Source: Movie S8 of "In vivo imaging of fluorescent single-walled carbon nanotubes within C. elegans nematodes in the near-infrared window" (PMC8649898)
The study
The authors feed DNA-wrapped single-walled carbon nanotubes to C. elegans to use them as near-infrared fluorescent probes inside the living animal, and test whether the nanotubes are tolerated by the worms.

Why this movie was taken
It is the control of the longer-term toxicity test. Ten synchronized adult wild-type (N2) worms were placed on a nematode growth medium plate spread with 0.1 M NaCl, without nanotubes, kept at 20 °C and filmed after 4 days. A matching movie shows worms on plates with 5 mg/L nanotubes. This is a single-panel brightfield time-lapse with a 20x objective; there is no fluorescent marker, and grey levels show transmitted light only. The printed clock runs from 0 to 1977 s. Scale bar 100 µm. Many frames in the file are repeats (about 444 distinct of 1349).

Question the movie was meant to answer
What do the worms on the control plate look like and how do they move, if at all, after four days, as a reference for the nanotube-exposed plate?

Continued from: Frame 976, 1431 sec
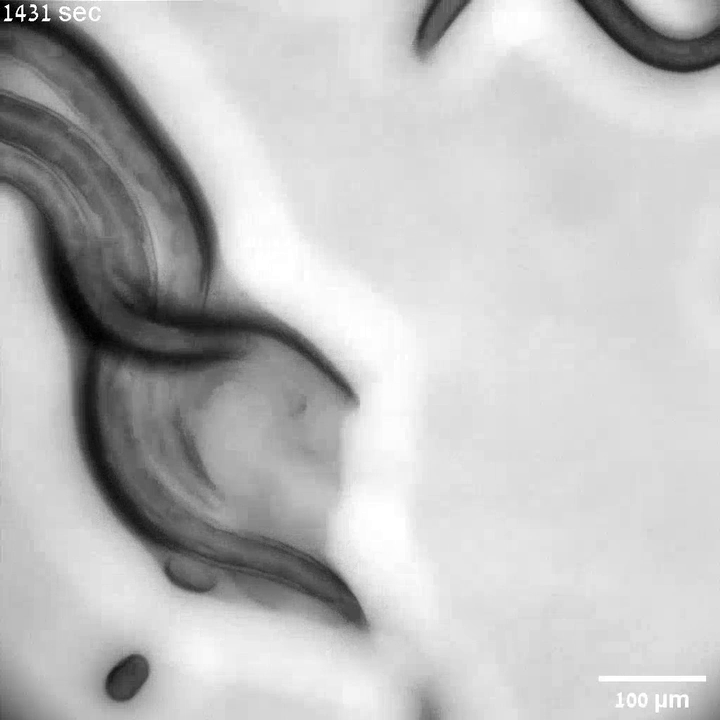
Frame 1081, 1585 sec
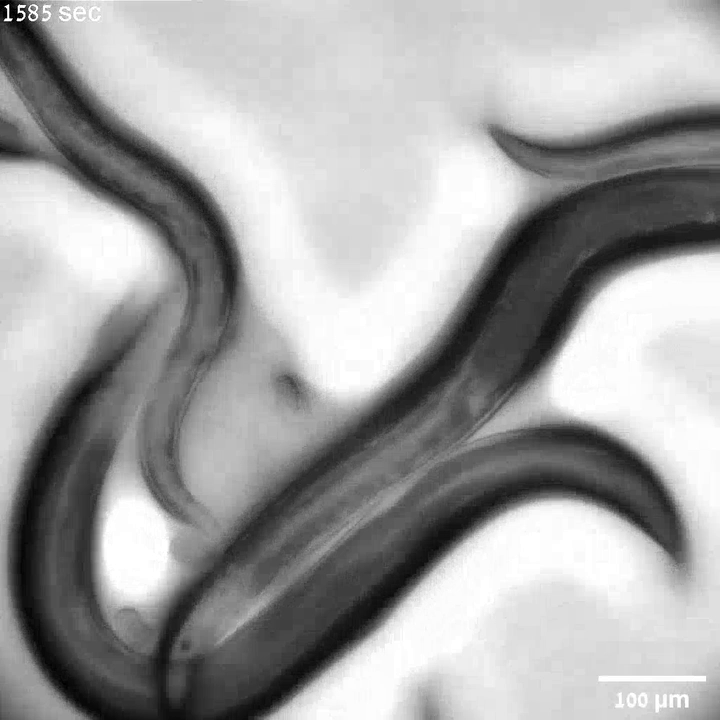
The group breaks up as its members crawl out, then larger adults push in. The arriving worm creeps along the film margin at about 4 µm/s until 1457 s. Once its front clears the film, it runs off at roughly 13–18 µm/s with a clean wave, its tail following by 1510 s. This speed-up supports capillary drag, though arousal could add to it. A larva also wriggles away, while one fine tail stays almost still beside the pocket, its owner resting or held.

By 1558 s a large adult has driven its tapered front in to that tail. From about 1563 s a second large adult comes in on the other side, its finely pointed end leading at roughly 35 µm/s, round the ovals and along the first one's flank. With a fine end ahead and a blunter one behind, this is probably a long reversal, and it leaves the body in a deep U by 1585 s. Another worm draws its fine tail away in the opposite direction. The newcomers are about 75 µm wide, against 45–50 µm for earlier worms. The slimmer "adults" may therefore be L4 or young-adult progeny, and the large ones founders, although feeding could also explain the difference. Bodies now hide or shift the ovals, so I cannot tell them apart.

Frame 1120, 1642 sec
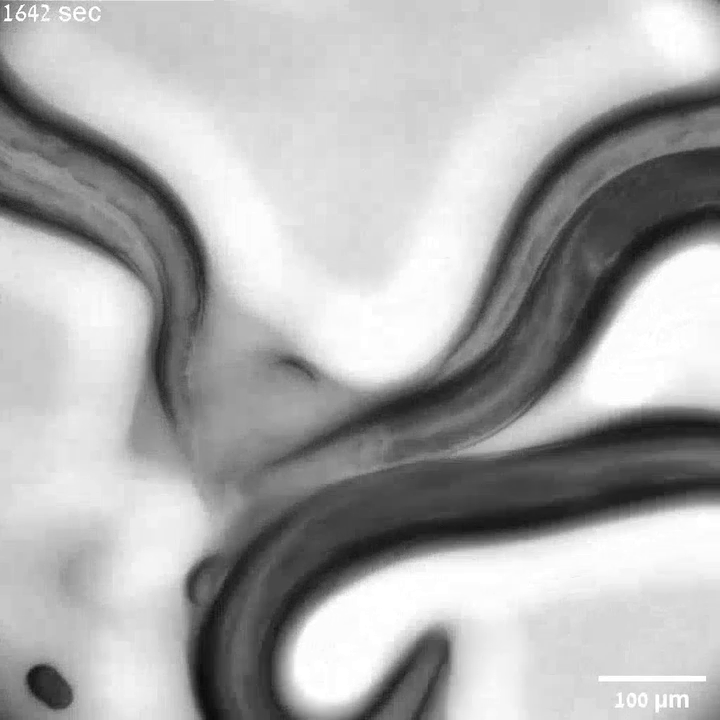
The large U-shaped adult ends its probable backing run, pushes forward, backs out again and then begins a sharp turn. Its blunter end, probably the head, curls over the pocket and runs along its neighbour at roughly 25–30 µm/s by 1602 s while its fine opposite tip is drawn after it, so a bend is feeding the whole body round. By 1624 s that fine end has run beyond view and the blunter end has pulled back to the pocket, as expected for another reversal. By 1642 s this body bends sharply downward; the tip rising beside it is probably its own front, and a reversal followed by an omega-like turn is a known *C. elegans* escape sequence. Crowding by the second large adult, which also retracts, may have triggered it.

A slim worm pushes in along the second adult's flank, then withdraws, while two slimmer bodies zip together opposite.

The loop traps both ovals, then leaves one alone on the agar. Away from bodies it is smooth and intact, about 50 × 35 µm, strong support for a laid, shelled embryo.

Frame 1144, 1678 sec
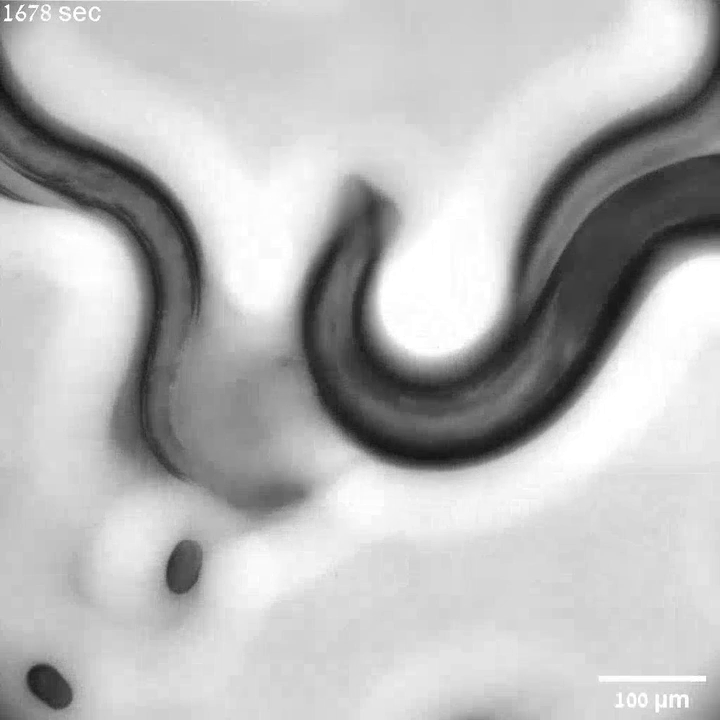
The large U-shaped adult completes an omega-like turn and escapes head-first. Its front sweeps through the tight bend and leaves by 1656 s, and its finely tapered tail follows the same track at about 45–50 µm/s, which supports my reading of the rising tip as its own front. This is among the fastest crawling here, with no sign of weak muscle.

The second large adult then does something similar. Its tip pushes across the pocket at about 14 µm/s, swings toward the ovals, and withdraws at roughly 35 µm/s after 1661 s. By 1674 s it has curled back, and it then advances at about 30 µm/s through a stationary bend. Reverse, deep bend, new heading is the usual steering sequence, though no touch clearly triggers it. The tip is probably the head.

The neighbouring slim worm creeps along the film margin at 1–2 µm/s. The pocket's mark vanishes as the film reshapes. Both ovals now lie free, smooth and about 50 × 35 µm, as expected for laid embryos.

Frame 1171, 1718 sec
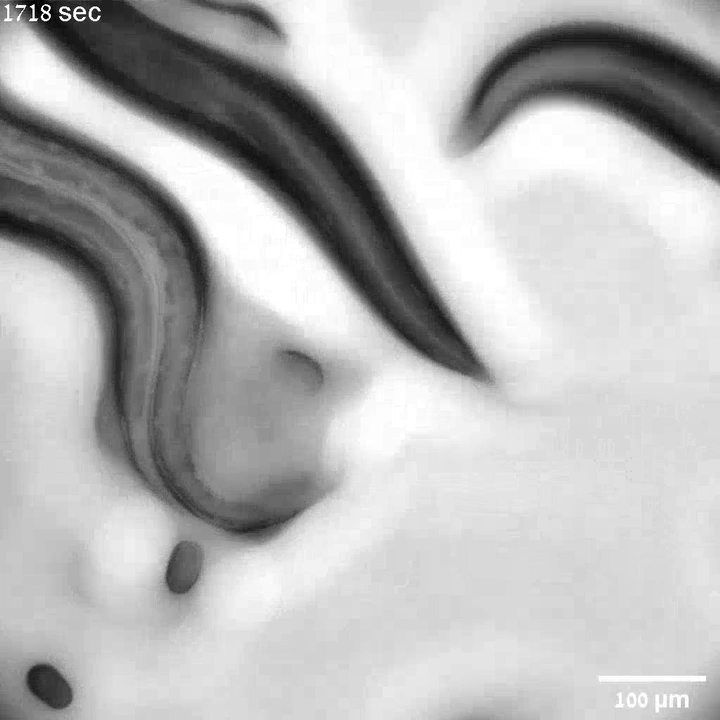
The second large adult and a paler neighbour crawl out together as a locked pair. The large adult's head straightens from its hook, then runs out of the group at about 17 µm/s, rising to roughly 35 µm/s by 1691 s. Its neighbour rounds the same bend in phase along its inner flank. Two tapered tails follow last, at about 20–25 µm/s, confirming my head assignment. In other work, touching *C. elegans* match gaits because mismatched bends push against each other; shared-film capillarity probably adds to this. Contact therefore need not slow these animals, as I had implied, when their bends match.

A third worm pushes its tip along the pair's outer flank until 1696 s, then retreats by 1705 s. Another end, possibly the same animal's, probes in behind the departing tails. Beside the pocket, a second body appears to slide in against the slim worm by 1705 s, while their tip follows the film margin.

The pocket's mark reappears as the large body moves off, so that body had probably hidden it. Both embryos stay put, unhatched.

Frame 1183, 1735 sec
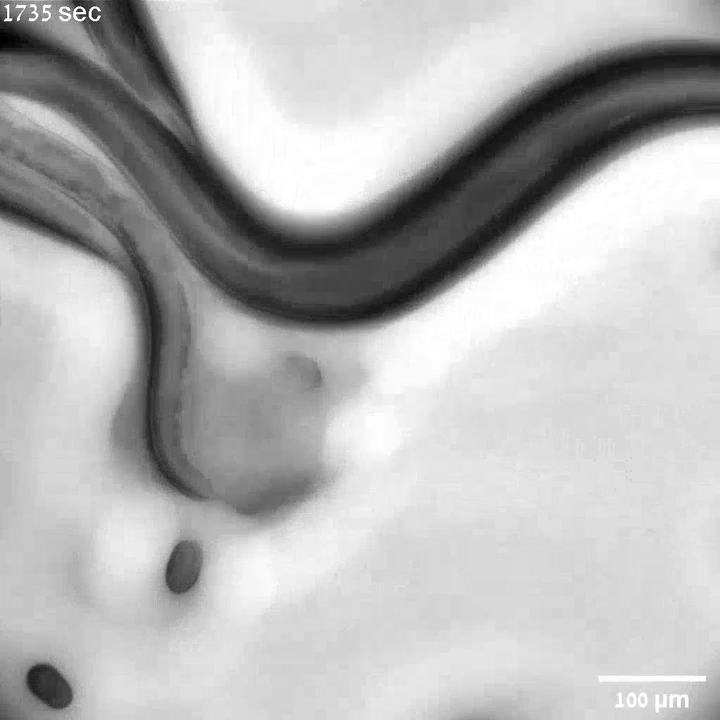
A large adult surges into the group, its propulsion strong. Its blunt front, probably the head, drives in at roughly 40–50 µm/s, meets the departing large adult's tail tip at about 1722 s, and reaches the slim worms' flanks by 1727 s. It seems to hesitate there, then exits along them by 1735 s. The trough behind it barely shifts while the thick body slides through, again the low-slip backward wave expected of forward crawling. It may be a large adult that left earlier, such as the one that made the omega-like turn, but its identity was not followed.

The fine tail it meets belongs to the large adult of the locked pair, which simply keeps crawling away head-first, drawing its tail after it. That tail was already withdrawing before the tips met, so the contact did not start its movement.

Of the paired slim worms, one pulls back by about 1727 s; the other withdraws roughly 100 µm along the film margin by 1735 s. Both touch avoidance and film drag could explain this. The pocket's mark fades without being covered, so film reshaping fits better than my hiding explanation. Both embryos stay put.

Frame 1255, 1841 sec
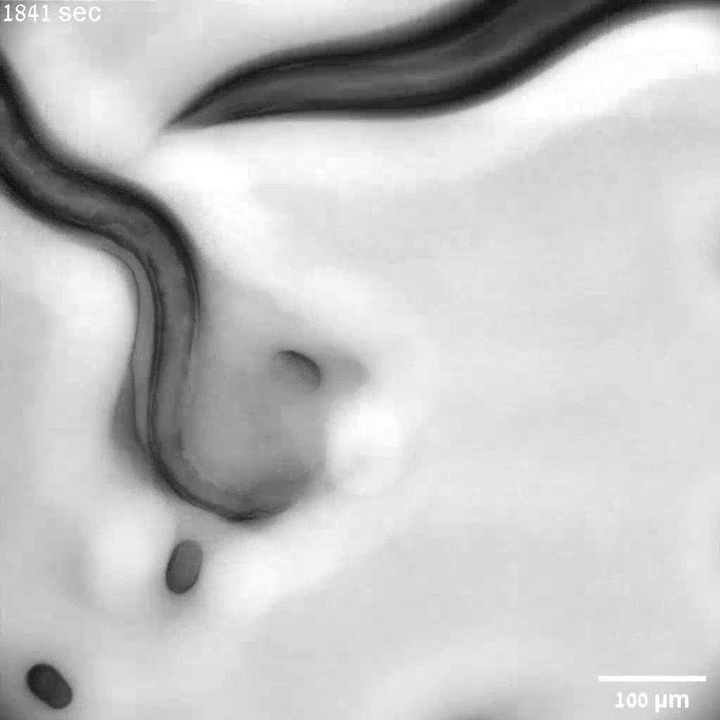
The large adult leaves the group head-first, and another large adult, possibly the same one having turned out of view, then crawls out on a new heading. The first body's tapered tail follows its track at 20 µm/s or more until 1753 s, then at about 8 µm/s as it slides along the slim worm, so the drive or the film drag changes within one run. The next adult's pointed front comes down the same flank at 1806 s, turns sharply aside and runs off at roughly 30 µm/s; a tapered tail trailing at 1841 s supports forward crawling.

The slim worm extends along the film margin only after the first adult goes, at about 7 µm/s until 1788 s. It slows, then slips back by 1841 s, perhaps in response to contact or film tension. Its visible end is finely tapered and probably the tail, in which case the extension is backing up and the slip is forward movement.

A larva undulates in to touch its flank at 1806 s and soon lies zipped along it, probably by capillarity. The pocket's mark sharpens again as the large body leaves, consistent with film reshaping. Both embryos stay unhatched.

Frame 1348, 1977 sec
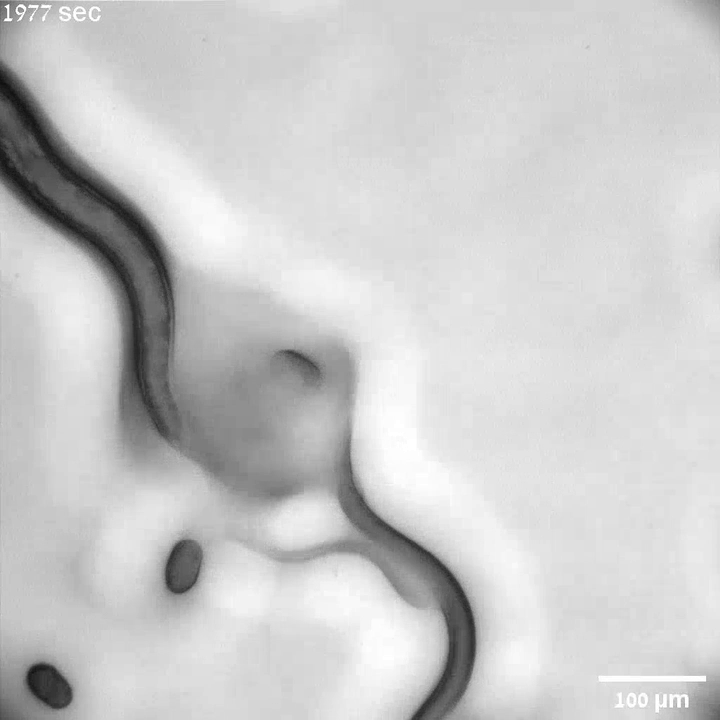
A juvenile crawls through the site head-first as the slim worm draws its visible end away. The juvenile arrives at roughly 18 µm/s by 1955 s, then slows to about 13 µm/s as its narrow tail follows the pocket's far margin, perhaps from film drag. Its body, about 480 µm long, is again near L3 size. The film bulges to meet its tail, consistent with capillary coupling. The slim worm withdraws, re-extends by 1933 s, then retreats at about 4 µm/s without visible contact with the juvenile. Because its fine end is probably the tail, this last move is more likely slow forward crawling than a reversal, though film tension could help.

One larva crawls off past the upper embryo by 1907 s. Another, about 210 µm long, probably shifts from the slim worm's flank to the juvenile's.

Both embryos remain unhatched, expected because embryogenesis takes many hours. The control baseline is therefore active crawling, reversals and likely successful reproduction; one field cannot give survival or brood size.

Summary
*C. elegans* crawls by alternating dorsal and ventral muscle contractions, while a surface film presses its body onto the agar and supplies grip. Here worms of several sizes were alive and mobile throughout. By 66 s a large worm slid through a nearly stationary bend, showing low-slip propulsion. The hooked worm alternated pauses with short runs at about 3 µm/s and reversals at about 10 µm/s, freed itself by 431 s by backing up and reorienting, then reversed again by 559 s; another adult made an omega-like hairpin beside it (396–422 s). From 577 to 1585 s, worms met, exchanged reversals for forward runs, lay flank to flank around a viscous pocket and dispersed; capillary pull from the shared film probably helped hold them together. Between 1563 and 1735 s, thicker adults backed in, made deep, omega-like turns and ran at up to 45–50 µm/s. Small larvae undulated on their own or lay zipped to larger bodies. Two loose ovals, probably laid embryos, were pushed about without collapsing and remained unhatched at 1977 s.

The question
The movie answers the question clearly in kind, but only partly as a reference. Control worms after four days look smooth and well-toned. They crawl forward, reverse, search with their heads and turn sharply (48–74, 357–422, 536–559, 1602–1661 s). Larvae, juveniles near L3 size (about 295–356 and 1933–1977 s) and probable embryos suggest successful reproduction. Near-pauses, as in the hooked worm at 74–163 and 448–501 s, belong to this baseline, so brief inactivity on the nanotube plate need not mean toxicity. However, one field with worms entering and leaving cannot give survival, brood size or average speed, and this movie alone says nothing about nanotube effects.

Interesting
1. Generations are probably mixed. Some adult-like worms are 45–50 µm wide, others about 75 µm (1558–1642 s), perhaps grown progeny beside founders. I am moderately confident. If so, a toxicity comparison could confuse the two generations. Marking founders or transferring them daily, and checking vulval and gonad stage, would test this.

2. Contact may either slow worms or couple their gaits. One worm sped up from about 4 to 13–18 µm/s after leaving the film (1457–1510 s), yet a pair crawled in phase at up to 35 µm/s (1678–1718 s). Film drag and mechanical coupling are plausible, but arousal could contribute; confidence is low to moderate. Vary film thickness, track isolated and paired worms, and compare touch-defective mutants.

3. Clustering recurs at one pocket although N2 usually forages alone on food [PMC6224195]. The matching nanotube-plate movie also shows worms bundled flank to flank, so clustering is not special to this pocket. Capillary trapping is likelier than social attraction, but crowding, food depletion or a food residue could also gather worms; confidence is low. Compare food-free drops, bacterial patches and dry agar, and measure residence time.

